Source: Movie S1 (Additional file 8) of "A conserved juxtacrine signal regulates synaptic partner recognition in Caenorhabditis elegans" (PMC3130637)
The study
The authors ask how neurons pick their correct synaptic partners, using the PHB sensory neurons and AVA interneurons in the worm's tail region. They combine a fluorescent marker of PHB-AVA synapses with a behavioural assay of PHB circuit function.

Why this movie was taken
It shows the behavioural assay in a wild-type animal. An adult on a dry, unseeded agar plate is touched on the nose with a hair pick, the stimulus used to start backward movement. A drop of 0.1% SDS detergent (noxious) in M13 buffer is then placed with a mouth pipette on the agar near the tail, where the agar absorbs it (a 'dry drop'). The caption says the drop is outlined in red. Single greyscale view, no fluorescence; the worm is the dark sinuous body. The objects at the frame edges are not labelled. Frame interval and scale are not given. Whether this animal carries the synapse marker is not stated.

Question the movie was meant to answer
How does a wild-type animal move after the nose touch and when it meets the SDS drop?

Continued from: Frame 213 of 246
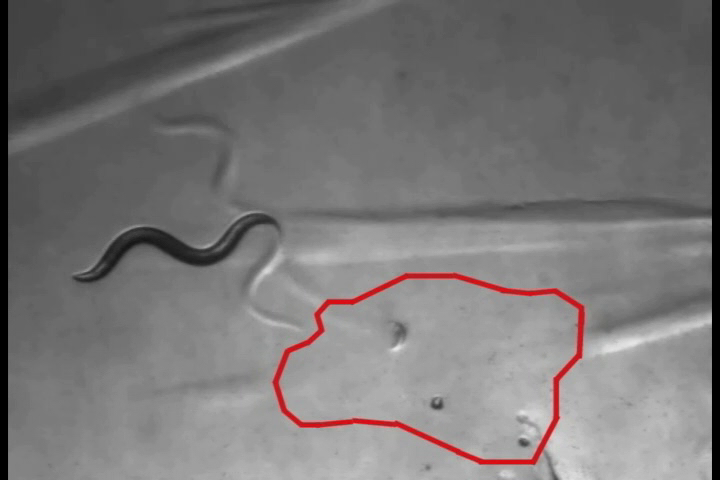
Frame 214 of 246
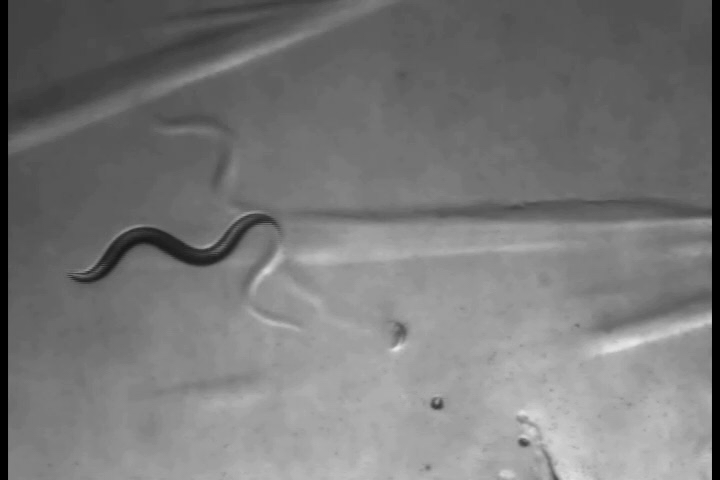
The worm continues its forward run: in this single frame its nose advances by only about 1% of body length, while the trunk keeps its shallow bends and the tail is still leaving the deeper one. Fine interlace stripes along the moving body, but not on the still agar, fit real motion. There is no pause or reversal, so the command circuit probably remains in the forward state, with AVA-driven backing suppressed.

The outline disappears, but this is only an annotation ending. SDS is not volatile and should remain in the agar, although the dry area is now almost indistinguishable from its surroundings. The phasmids are well away from it, so PHB is probably no longer being stimulated. The groove left by the retreating tail is clear only to about the former border. The deeper entry seen earlier left little lasting trace, so the groove cannot show how far the phasmid openings went in.

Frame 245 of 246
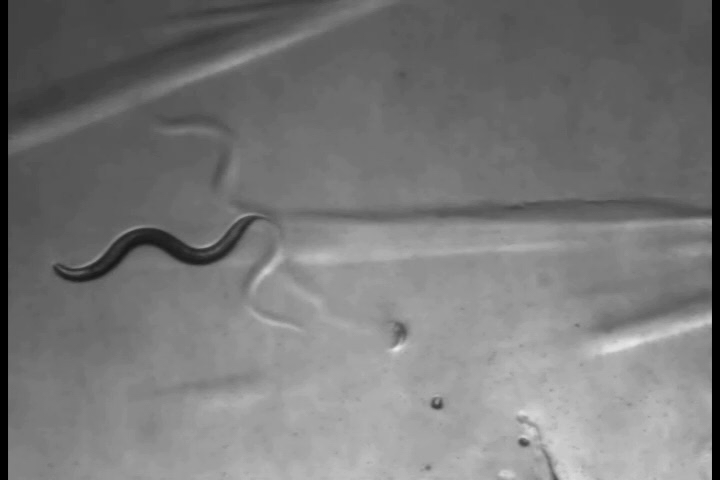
The worm's forward run runs down, turns into a small backward slide and then a pause, though its head stays active. It slides forward by roughly 8% of body length, mostly by about frame 221, and stops. From about 230 to 240 the extended head and the tail both move tailward along the same path by 3 or 4% of body length, while the trunk bends keep their places. The body then stands still and creeps forward again by a percent or two in the last few frames, as the head curls to the same side as at the start. Neck muscles are probably still being driven, by RMD and SMD among others in other work, while B-type drive to the trunk falls too low to carry the run on.

The backward slide is slow and far too short to show a tail-to-head wave. It could be a brief, weak bout of AVA and A-type drive, or body tension relaxing as forward drive lapses. With the nose untouched and the phasmids far from the SDS, it looks spontaneous, as does the pause. Delayed SDS harm is less likely given the mobile head, but not excluded. The forward state after the switch thus outlasted its trigger but was not permanent. Overall, the animal backed after probable nose touch and went forward soon after meeting SDS, as expected if PHB restrains backing.

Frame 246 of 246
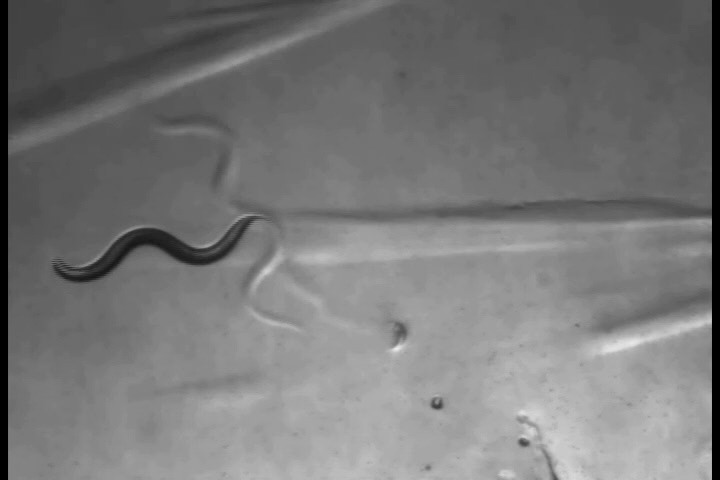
The worm's pause is ending in forward crawling. In this single frame the tail draws on along its path by about 1% of body length, in the same direction as its creep over the preceding few frames, while the mid-trunk keeps its bends. At the head the curl deepens by a percent or two of body length, as neck muscle on the inner side probably shortens. Deepening of the head bend as the whole body slides headward fits a new bend being started at the head, with B-type drive to the trunk probably recovering.

One frame cannot show whether the run will last. The restart comes with no nose contact and the phasmids well away from the SDS, so it looks spontaneous and does not change the reading of the test: the tail met the treated area, and backing soon gave way to a sustained forward run.

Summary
In other work, nose touch excites ASH and other sensory neurons, which recruit AVA and A-type motor neurons to drive backing. PHB senses repellents at the tail and opposes that backing. This worm first crawled forward at a varying pace (frames 1–93), its body sliding through bends held by the agar. The drop appeared behind the tail by frame 35 and was soaking in by 72, without an obvious response. The pick was swung onto the nose at about 75 and overlapped it until about 91, while the worm kept crawling. Backing began at 94–95, as the pick left, and by 126 the worm had withdrawn about half a body length along new, headward-travelling bends. The tail crossed into the outlined area at about 135, went in by about a tenth of a body length, and turned back at about 147, as the head began to curl deeply. PHB probably helped tip the circuit from AVA-driven backing to B-type forward drive. The worm ran forward to about 221, slid back by 3 or 4% of body length between about 230 and 240, paused, and was moving forward again by 246.

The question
Partly. The movie clearly shows the sequence of behaviour: backing after probable nose touch (95–126), then a switch to forward about a dozen frames after the tail met the SDS area (135–147), sustained past 214. In other work, wild-type worms back into control buffer for over a second but stop in dilute SDS in about a third of that time (PMC5942785). A dozen frames fits if playback is near 30 frames per second, but the frame interval is not given. In the same study's *unc-40* movie, by contrast, the worm backs for over a hundred frames, until its whole body has entered the drop. The cause is still not established. Overlap with the pick does not prove contact, the moment the phasmid openings met SDS cannot be seen, reversals also end spontaneously, and no buffer-only trial is shown. Neither PHB activity nor its synapses with AVA are visible. Calcium imaging elsewhere shows that SDS at the tail excites PHA and PHB (PMC5307315), but their role here is inferred.

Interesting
First, the backing-to-forward switch came with one deep head bend that changed the worm's heading (147–188). It could be a shallow version of the turn that often ends reversals, steering the worm away from its old path. The bend is clear, but its link to SDS is uncertain. Compare bend depth and direction after SDS and buffer, with and without PHB.

Second, backing slowed before the visible tail tip reached the outline (95–126), by roughly a quarter. The touch-evoked command may already have been fading, so PHB might only have hastened its end. Confidence is moderate, because the thin tail tip is hard to see. Track backing speed without a drop, and image AVA calcium.

Third, the later forward run gave way to a tiny backward slide and then resumed, with no touch and no SDS near the tail (221–246). The slide is clear, its cause a guess: a weak bout of backing drive, or relaxation as forward drive lapsed. It shows that forward movement can stop here without either stimulus, which limits what one trial can prove. Image AVA and B-type motor neurons together during such pauses.

